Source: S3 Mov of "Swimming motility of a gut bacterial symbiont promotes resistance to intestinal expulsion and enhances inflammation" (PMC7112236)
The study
The authors colonise germ-free larval zebrafish with a single gut symbiont, Vibrio ZWU0020, and use live imaging and bacterial mutants to ask what swimming motility and chemotaxis do for bacteria living in the intestine.

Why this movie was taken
To follow whole gut populations of three strains over many hours: wild type (label "wt"), Δmot (lacks pomAB, the flagellar motor; cannot swim) and Δche (lacks cheA2; swims but cannot chemotax; label "che"). It is a montage of time lapses; the strains appear to be shown one after another, with the clock probably restarting for each. Live, anaesthetised larvae, light sheet microscopy, starting about 24 h after inoculation. White signal is bacterial fluorescence (dTomato marker); host tissue such as yolk, swim bladder and ventral skin, and gut contents, can autofluoresce. The view spans the whole intestine, stitched from four subregions, foregut at left. The clock is in hours (0.0 h in the first frame, 13.8 h in the last); frame interval not stated. Scale bar 200 µm.

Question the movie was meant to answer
How are the bacteria of each strain arranged along the gut, and does this change over time?

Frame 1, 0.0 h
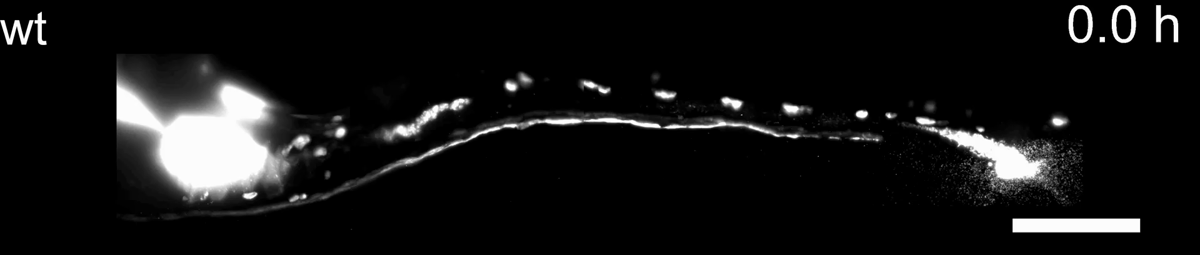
The larval zebrafish intestine is a mucus-lined tube, widest at the foregut bulb and narrowing through the midgut to the vent. In other work, its muscle drives peristaltic contractions that mix the contents and push them tailward, so a resident bacterium must grow, or hold its position, fast enough to offset expulsion. Vibrio ZWU0020 carries a flagellar motor driven by PomAB, and CheA2 relays chemical cues to that motor. Comparing wild type with Δmot and Δche therefore asks whether persistence upstream needs swimming itself or swimming that is steered.

About a day after inoculation, the wild-type population is concentrated at the head end of the gut. The dTomato signal saturates in a compact mass roughly 170 µm across, filling much of the bulb. Earlier work found this strain living mostly as single, motile cells, most abundant in the bulb (PMC4961409), so the mass is probably a crowd of swimmers, although one still frame cannot show swimming and saturation hides cell density. The neighbouring bright patches may be host autofluorescence or light from the mass reflected by the swim bladder.

A ragged strand, about 150 µm long, already lies in the anterior midgut, so the population is not confined to the bulb. Oval bodies 10–20 µm long sit just ventral to the bulb, outside its scalloped margin; they are too large for single bacteria and are probably host cells. The scattered spots farther back could be host cells, gut contents or small bacterial clusters. The continuous ventral line is most likely skin, while the bright wedge near the vent is of uncertain origin.

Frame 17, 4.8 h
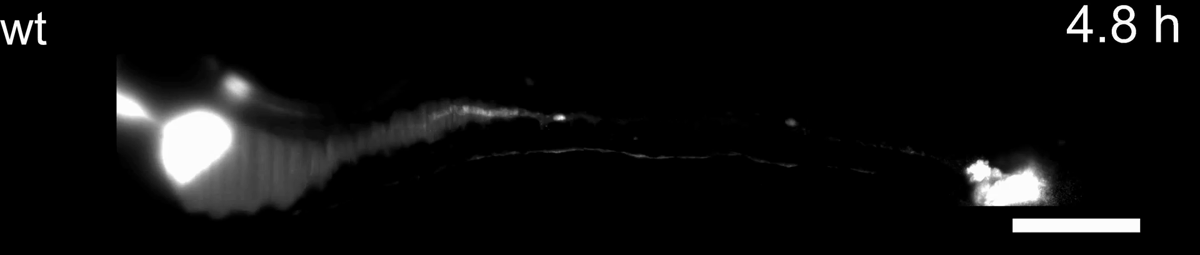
The wild-type population spreads out from its dense core through the foregut lumen and into the anterior midgut. The midgut strand becomes a continuous, scallop-edged band by 0.6–0.9 h while a haze brightens ventral to the core; by 1.5 h the haze lies behind the core too. It is brightest around 3.3 h, and by 4.8 h it joins the midgut band in one tapering field. Growth of free, swimming cells would explain this, although single cells are not resolved and a smooth haze may include light scattered from the core or gut autofluorescence. The gain is probably real, because it develops while the ventral skin line dims. That dimming (bleaching or display rescaling) could also account for the fading midgut spots.

The core repeatedly elongates and rounds up, lengthening from about 125 to 190 µm between 2.1 and 3.9 h and shortening to about 110 µm by 4.8 h. This argues against it being yolk and suggests a deformable, liquid-like community, perhaps squeezed by gut contractions. The bright patch above the bulb lengthens and shrinks in step with the core, so it is probably core light reflected by the swim bladder. The core's small size at 4.8 h may be transient.

At the vent, the wedge becomes a compact, lobed mass by 1.5 h and then stays, consistent with expelled bacteria or gut contents, though expulsion itself is not seen.

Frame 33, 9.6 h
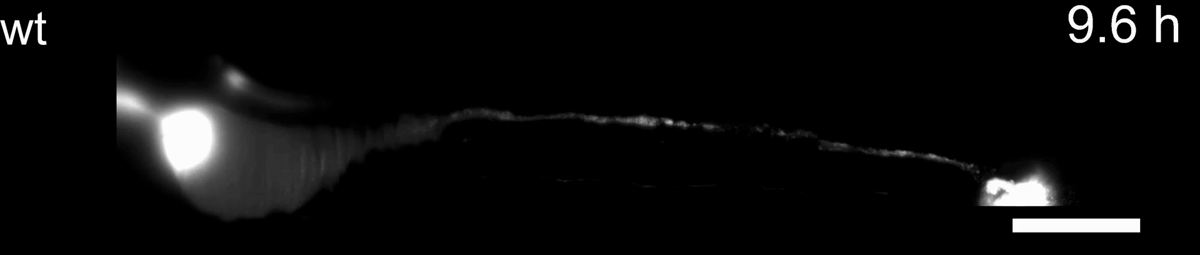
The wild-type population now lines nearly the whole length of the gut, while the bulb remains its main reservoir. Occupation does not advance as a single front: a thin distal strand near the vent strengthens from 5.7 h while the anterior midgut signal lengthens tailward, and by 9.6 h the two nearly join. The distal strand probably reflects local growth or cells shed from the bulb and carried down by peristalsis. This gain is not a display effect, because the ventral skin line keeps dimming.

The dispersed pool persists in the bulb, although its haze dims by about a quarter, consistent with growth and re-entry by swimming offsetting loss, neither of which is resolved here. Its outline pinches behind the bulb at 7.8–8.1 h, then widens again, consistent with gut contraction reshaping the lumen and its contents.

The dense core stays against the anterior wall. Its saturated area falls by about a third, but neighbouring anterior signal loses nearly half its brightness over the same hours, and a bright mass surrounded by glare looks smaller as it dims. Bleaching or display rescaling could therefore explain the shrinkage, so it does not show that cells are leaving the core. The vent mass persists.

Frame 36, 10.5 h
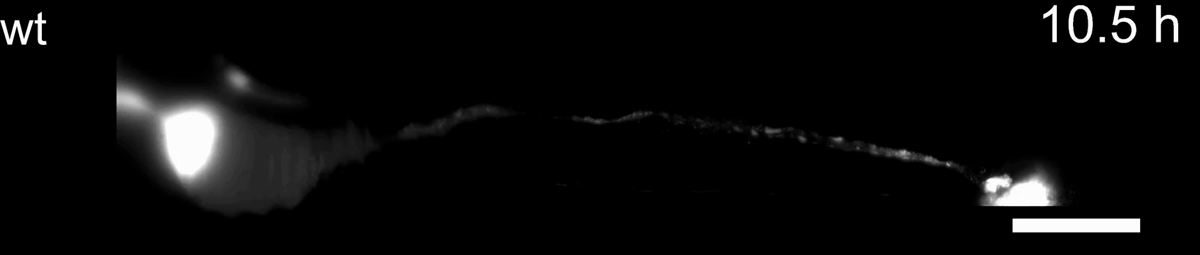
The gut is reshaping its bacterial contents faster than the population itself appears to be changing. At 9.9 h the dispersed wild-type pool occupies a swollen anterior midgut that ends at an almost empty stretch. Haze then reappears around a central strand in the midgut beyond. By 10.2 h this region has narrowed to a continuous thread, and by 10.5 h the thread is constricted behind the bulb and broken again in the midgut. Muscle contraction squeezing a fluid-filled lumen probably explains this. The abrupt edge at 9.9 h is a stitching seam, but it suggests the gut moved between subregion scans, well within one frame interval.

The near-continuous strand at 9.6 h was therefore partly a momentary lumen shape, not a settled colonisation front.

Farther back, the signal breaks into bright clumps that redistribute, consistent with small aggregates shuffled by flow, though their direction cannot be followed. The core and vent mass essentially hold, and the bulb remains the reservoir.

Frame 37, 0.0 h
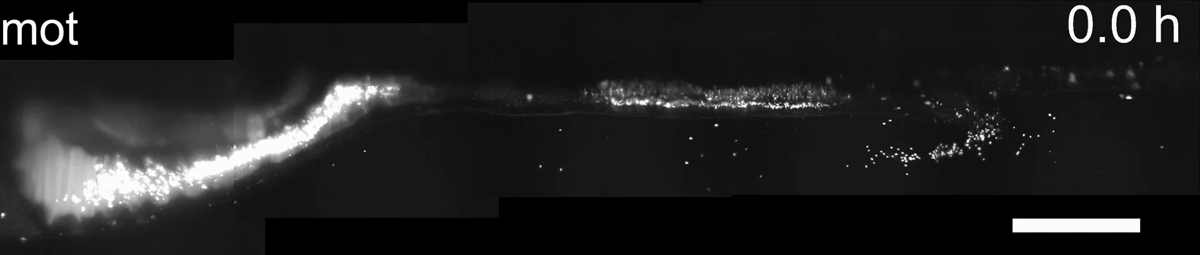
The movie now shows a different larva carrying Δmot, so the contrast with wild type is between strains, not a change over time. Without PomAB the bacteria cannot swim, and they lie largely as clumps rather than as a dispersed pool. Rounded aggregates, the separate ones roughly 5–20 µm across, sit along the ventral side of the bulb and merge into a dense strand that continues behind it. Non-swimming cells probably stay with their siblings or are packed together by mucus and gut contractions, then carried tailward. A smooth haze at the front of the bulb could be dispersed cells, scattered light or tissue autofluorescence.

Farther back, a beaded line runs beneath a finely speckled band. The line may be bacterial clumps; the specks may instead be vesicles in gut-lining cells, since larval zebrafish have lysosome-rich enterocytes in the posterior midgut. The scattered ventral points are probably host cells. One still frame cannot show whether this clumped population is being lost.

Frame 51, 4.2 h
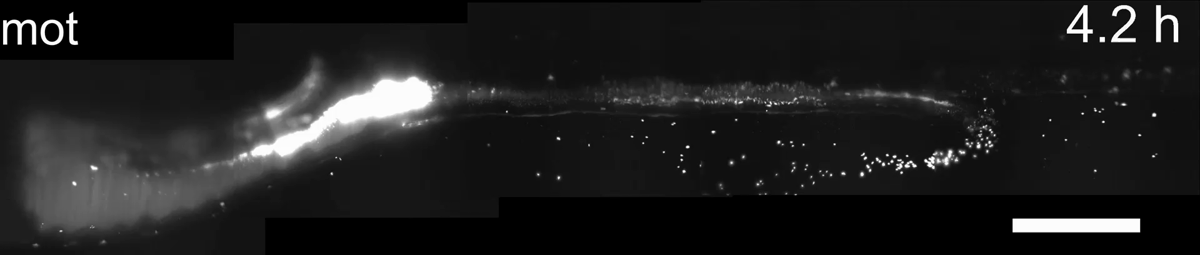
The Δmot population is being swept out of the bulb and packed into one large aggregate at the entrance to the midgut. Between 0.0 and 2.1 h most of the separate clumps disappear from the bulb as the strand behind it thickens, and their granular texture merges into a saturated mass. Peristalsis and mucus probably gather non-swimming cells, while growth may add to the mass; saturation hides how much. The rear edge then roughly holds to 4.2 h while the thin upstream tail tends to shorten, so the aggregate is temporarily lodged rather than moving steadily toward the vent.

The smooth bulb haze keeps its shape after the clumps leave but dims by about half, which favours autofluorescence or scatter that bleaches, though unresolved dispersed cells remain possible. A bulb with few resolvable cells can therefore still look hazy, so part of the smooth bulb signal in the wild-type larva may not be bacteria either.

Farther back, a thin strand reaches the vent region by 0.9 h, consistent with some material passing. The ventral specks near it spread forward, so expelled bacteria now compete with my earlier host-cell reading; expulsion itself is not seen.

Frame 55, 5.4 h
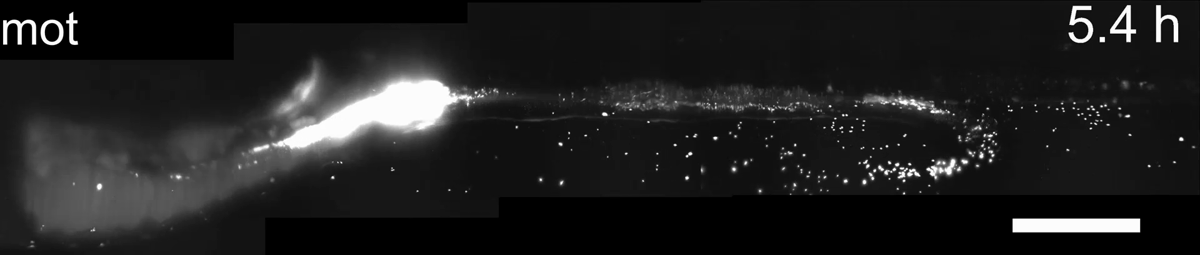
The Δmot aggregate stays lodged for most of this interval, then shifts tailward while shedding small pieces from its rear end. Its rear edge stays within about 20 µm of its 4.2 h position until 5.1 h, then the whole mass moves roughly 35 µm in 18 min. From 4.5 h clumps and specks protrude or lie just behind it, forming a short stream by 5.4 h. Peristalsis probably pulls fragments from a mucus-bound mass that remains too bulky to pass; gut bacterial aggregates are thought to be encased in mucus (PMC8514234). The body broadens by 5.4 h, consistent with continued collection or growth, though glare from saturation exaggerates its size. The narrow neck seen at 5.1 h refills within 18 min, so some reshaping is probably transient gut squeezing.

Near the vent, the thin strand turns brighter and clumpier at 5.1–5.4 h, consistent with arriving fragments. A group of specks then appears behind the vent at 5.1 h and lies farther tailward at 5.4 h. Such a sudden arrival favours expelled bacteria over host cells, although passage through the vent is not seen. The bulb gains no dispersed pool.

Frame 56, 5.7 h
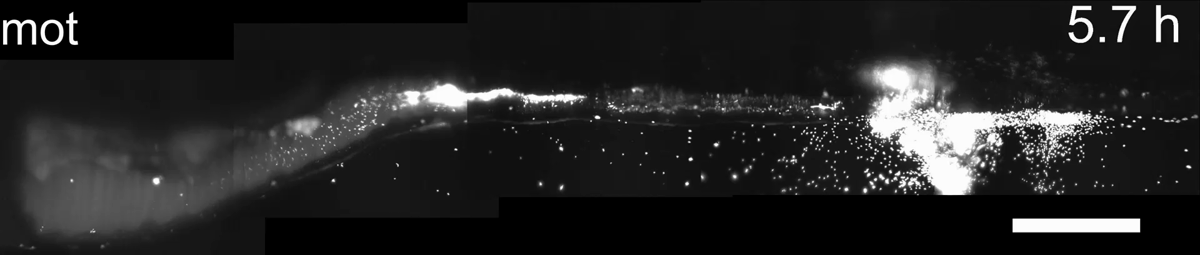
The gut has just expelled most of the Δmot aggregate. Within 18 min the saturated mass vanishes from the midgut entrance, while a larger, fragmented mass appears at the vent and spills ventrally beyond the body, surrounded by many new specks. If this is the same material, it travelled roughly 0.9 mm, averaging about 50 µm per minute or more, after shifting only about 40 µm in the previous 1.2 h. Such an abrupt change favours strong gut contractions dislodging a lodged mass over gradual drift or local growth. The transit fell between frames, and the part of the mass lying dorsal to the vent could be in the hindgut or outside.

A small clump and thin strand remain at the midgut entrance, with scattered specks just upstream, probably stragglers that could regrow. The bulb haze is unchanged, so it was not glare from the aggregate and is mostly autofluorescence. My host-cell reading of the ventral specks near the vent now looks wrong: most are probably expelled bacteria.

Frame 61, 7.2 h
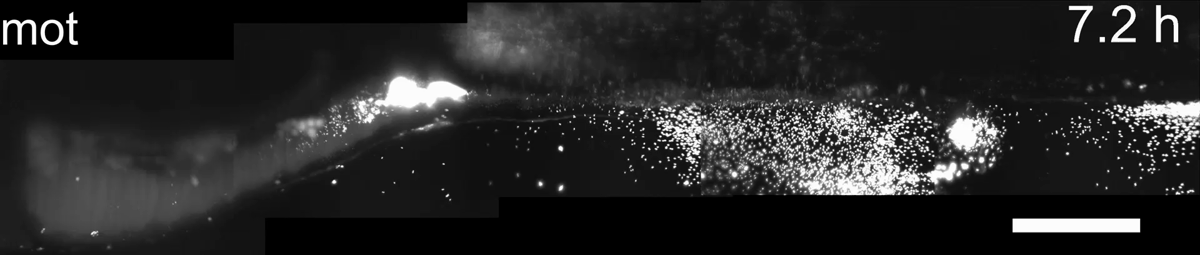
The remnant Δmot population is reassembling into a new aggregate where the last one lodged. By 6.0 h the thin strand behind it is gone and the leftovers form a thicker, saturated mass at the midgut entrance, whose tailward end then retracts headward as it shortens from about 200 to 130 µm by 7.2 h. The first thickening takes 18 min, which favours gathering and compaction by gut contractions over growth. The specks just upstream coarsen and brighten more gradually, consistent with dividing or merging small clusters. The bulb stays nearly empty, so these survivors rebuild without a dispersed pool.

The expelled cells thin out from the vent region, spreading headward along the ventral side while a fainter cloud moves headward above the gut. Both slow down, and a denser strip slides tailward. Since Δmot cannot swim, fluid moving between larva and mounting gel probably carries them. The dorsal mass at the vent, gone by 6.0 h, was therefore probably already outside or soon expelled.

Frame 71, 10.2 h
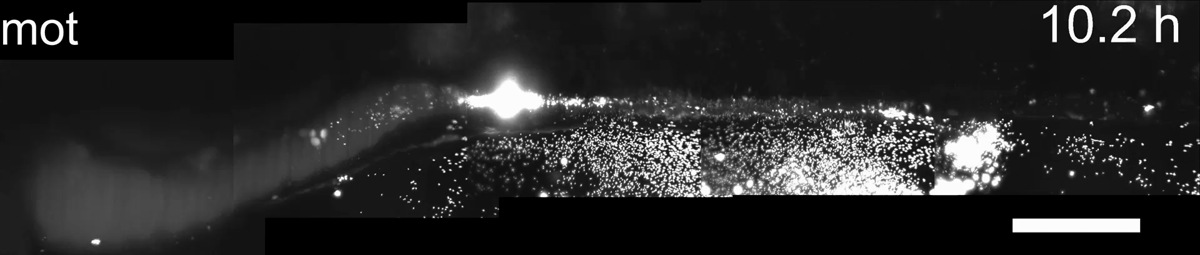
The Δmot population is repeating its loss cycle: the rebuilt aggregate compacts, then slips tailward into the midgut. Until 8.7 h it holds at the midgut entrance while rounding up. It edges back by 9.3 h, jumps about 85 µm within the next 18 min, and by 10.2 h is drawn into a spindle with strands at both ends. Such halting movement fits occasional strong contractions overcoming its lodging better than steady drift, and the spindle shape is probably gut muscle stretching a deformable, mucus-bound mass.

The small clusters upstream thin out as it compacts and moves, probably swept up with it or pushed past, so the reserve that could reseed this site shrinks. The bulb still gains no dispersed pool. Fragments appear just tailward of the aggregate by 7.8 h and form a beaded trail toward the vent by 10.2 h, consistent with continual shedding and partial loss.

Outside the gut, the expelled cells keep spreading headward along the ventral side, while the denser strip disperses tailward.

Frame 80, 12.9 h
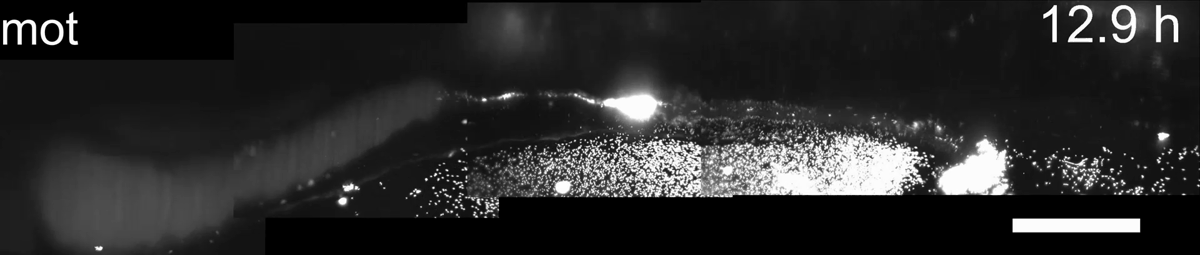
The gut first breaks up the Δmot aggregate, then gathers the remains and carries them further down the midgut. Already at 10.5 h the mass is drawn out over about 170 µm, with a heavy trail of clumps toward the vent, and by 11.1 h its densest part lies about 95 µm farther tailward. Specks also reappear behind the bulb, a few inside it, so the upstream reserve was not steadily disappearing as I suggested. Because these cells cannot swim, backward flow from gut contractions probably carried them headward.

By 11.4 h the tailward trail has thinned and new specks lie behind the vent, suggesting partial expulsion, although passage is not seen. The remaining compact mass sits about 50 µm headward, then advances roughly 150 µm by 12.9 h, about half of it in one 18 min step, and enlarges, probably more by collecting upstream cells than by growth. The specks give way to a thin trailing strand and the tissue behind the bulb clears. Backflow therefore delivers Δmot cells upstream only briefly: without swimming they establish no lasting pool and are swept tailward again.

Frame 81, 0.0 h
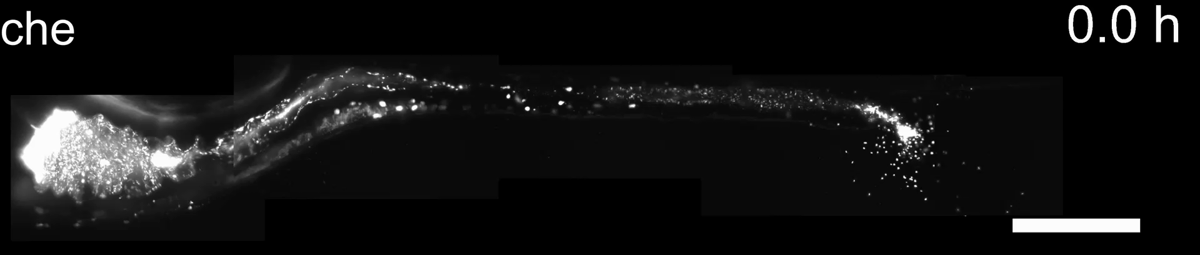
The movie restarts with a third larva, carrying Δche, whose bacteria fill the foregut bulb. Without CheA2 they can still turn their flagella but cannot steer by chemical cues. A saturated mass lies against the anterior wall, and behind it hundreds of fine specks, probably single cells or small groups, mingle with larger clumps out to a scalloped margin that probably follows the folded gut lining. The straight edges between mass and specks look like an image-processing boundary, so the two may grade into each other.

This arrangement is closer to wild type than to the Δmot clumps, so undirected swimming may suffice to disperse cells. Growth within mucus could look the same, and cells here may simply not yet have been swept out; persistence is the test.

A clump sits at the bulb exit, and beaded strands line the anterior midgut, although some of this may be host autofluorescence. A bright streak at the vent with specks ventral to it suggests expulsion is already under way, by analogy with Δmot.

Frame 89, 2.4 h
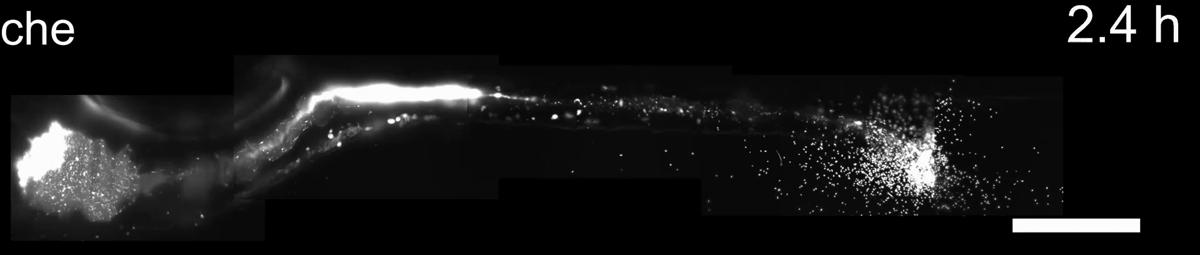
The gut is draining Δche cells tailward even though they can swim. Within 18 min the clump at the bulb exit is drawn into a strand through the anterior midgut, and by 0.9 h a compact mass has gathered there. The mass lengthens to roughly 270 µm by 2.4 h, its leading end advancing about 200 µm. Peristalsis probably packs cells and mucus together here, as in Δmot; growth may contribute.

The bulb pool meanwhile loses many of its bright specks and clumps, consistent with its feeding the mass. The pool's abrupt withdrawal from the bulb exit at 2.4 h may be a transient contraction. The remaining haze moves with the pool's margin, favouring unresolved cells or scattered light within the lumen over wall autofluorescence. The anterior core largely holds.

A hindgut clump thickens at 0.9 h, then gives way to a dense burst of specks at the vent by 1.2 h, strongly suggesting expulsion. Undirected swimming thus slows loss at best; whether the bulb refills is the test.

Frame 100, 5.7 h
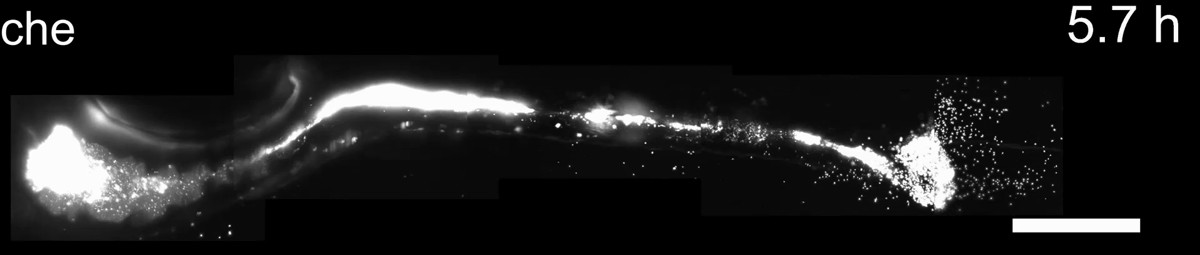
The Δche population is exporting cells in pulses while its bulb community holds, and even gains. By 2.7 h the leading end of the midgut mass has pinched off a piece, smaller clumps are strung through the midgut and one lies in the hindgut. At 3.0 h a thick hindgut mass runs continuously into the cloud outside the vent; by 3.3 h it is gone and the cloud is denser, the clearest evidence so far of bacteria being expelled. The pinched-off piece is not lost: it lies against the main mass again by 3.3 h, so such necks can be momentary squeezes. A smaller hindgut clump comes and goes around 4.2 h. By 5.7 h the midgut mass has extended into a train of fragments, with a new strand reaching the vent, probably stretched and carried by peristalsis.

The midgut mass nevertheless ends thicker and longer, so growth or supply from the bulb must offset its losses. The bulb pool returns to the bulb exit by 2.7 h, supporting a transient contraction, and the core roughly doubles in saturated area. This fits growth plus retention by undirected swimming, weakening my draining interpretation.

Outside, most specks headward of the vent clear between 5.4 and 5.7 h, probably moved by fluid.

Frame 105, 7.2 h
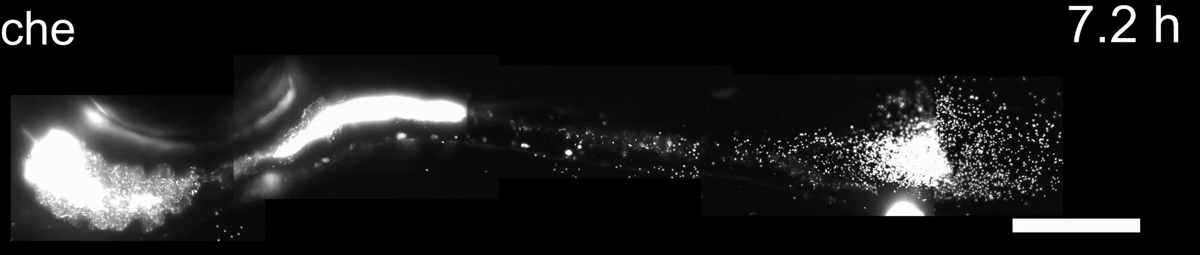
The Δche population loses its distal half in a series of expulsions while its bulb community grows. At 6.0 h the hindgut strand runs to the vent and curls out ventrally, so this time passage is almost directly seen. By 6.3 h the hindgut strand is gone, the mass outside is larger, and midgut fragments have probably rounded into a ball about 60 µm wide. The ball moves roughly 90 µm tailward in 18 min, then a similar rounded mass appears at the vent by 6.9 h and lies ventral to it by 7.2 h. A second piece follows: the bud at the leading end of the midgut mass at 6.3–6.6 h disappears, an elongated clump of similar size lies about 360 µm farther down at 6.9 h, and it too is gone by 7.2 h. Such successive departures are consistent with repeated peristaltic pushes on cohesive, perhaps mucus-bound material.

The midgut mass shortens from both ends and thickens, probably through compaction plus loss of fragments; its blunt tailward edge may partly be a stitching seam. Meanwhile the bulb pool brightens and the core stays at least as large, supporting growth and retention upstream. Outside, specks again spread headward from the vent, probably fed by the new expulsions.

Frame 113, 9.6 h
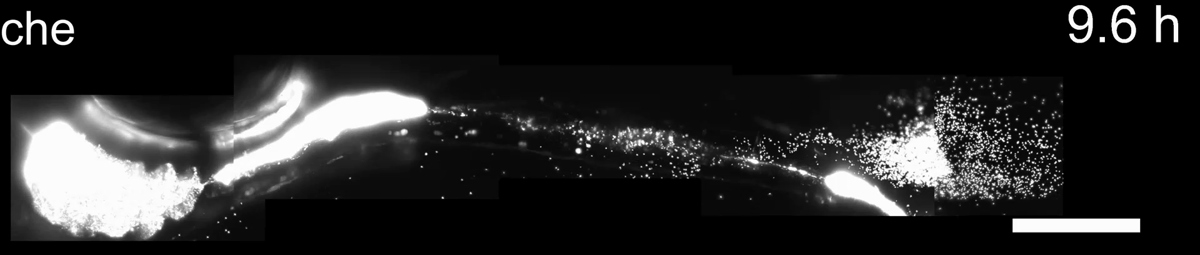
The Δche population grows at the head end while the gut takes another piece from its tail end. The bulb pool brightens steadily, its separate specks merging toward saturation, and its scalloped margin fills back to the bulb exit. The midgut mass thickens and its headward end extends roughly 100 µm to meet the pool by 9.3 h, so the earlier shortening there was temporary. Growth probably drives this gain, with the bulb supplying more cells. The thin neck between them at 9.6 h is probably a gut contraction.

Loss is slow at first, as a speckled strand feeds the vent from 7.5 h. At 9.3 h a piece about 90 µm long pinches off the midgut mass. By 9.6 h it is gone, and a longer mass fills the hindgut. If this is the same piece, it travelled about 600 µm in 18 min, probably collecting midgut clumps on the way.

The brightening curve above the midgut is probably bacterial light scattered by the swim bladder surface.

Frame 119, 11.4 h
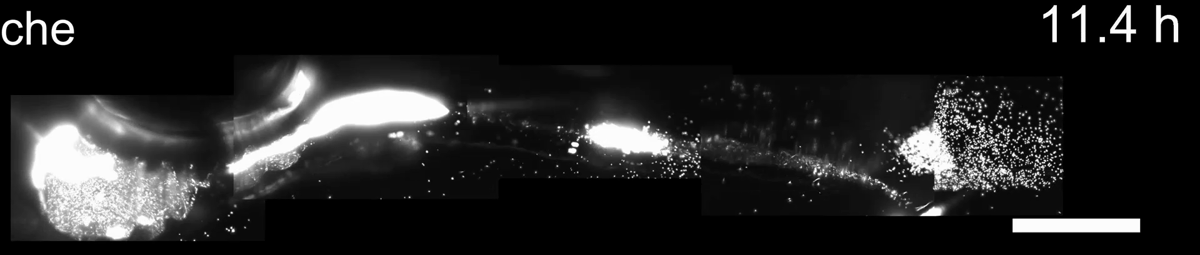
The Δche gut expels another mass, then draws cells out of the bulb and sends a further piece tailward. The hindgut mass is gone by 9.9 h, probably through the vent, though the cloud outside barely grows. From 10.5 h the bulb pool dims until single specks are visible again, while the core stays saturated. Meanwhile the midgut mass stretches, its leading end advancing about 140 µm by 11.1 h as its headward end thins to a neck. Peristalsis is probably pulling bulb cells into the mass, so the growth I reported upstream is not secure: undirected swimming keeps a pool but does not stop its export.

By 11.4 h the leading end has shortened by about 100 µm and a separate mass about 125 µm long lies farther down, probably a broken-off piece, perhaps with midgut specks gathered in. The strand that briefly thickened to the vent at 11.1 h has faded, consistent with a contraction pushing material through. Most specks headward of the vent clear outside, probably carried by fluid.

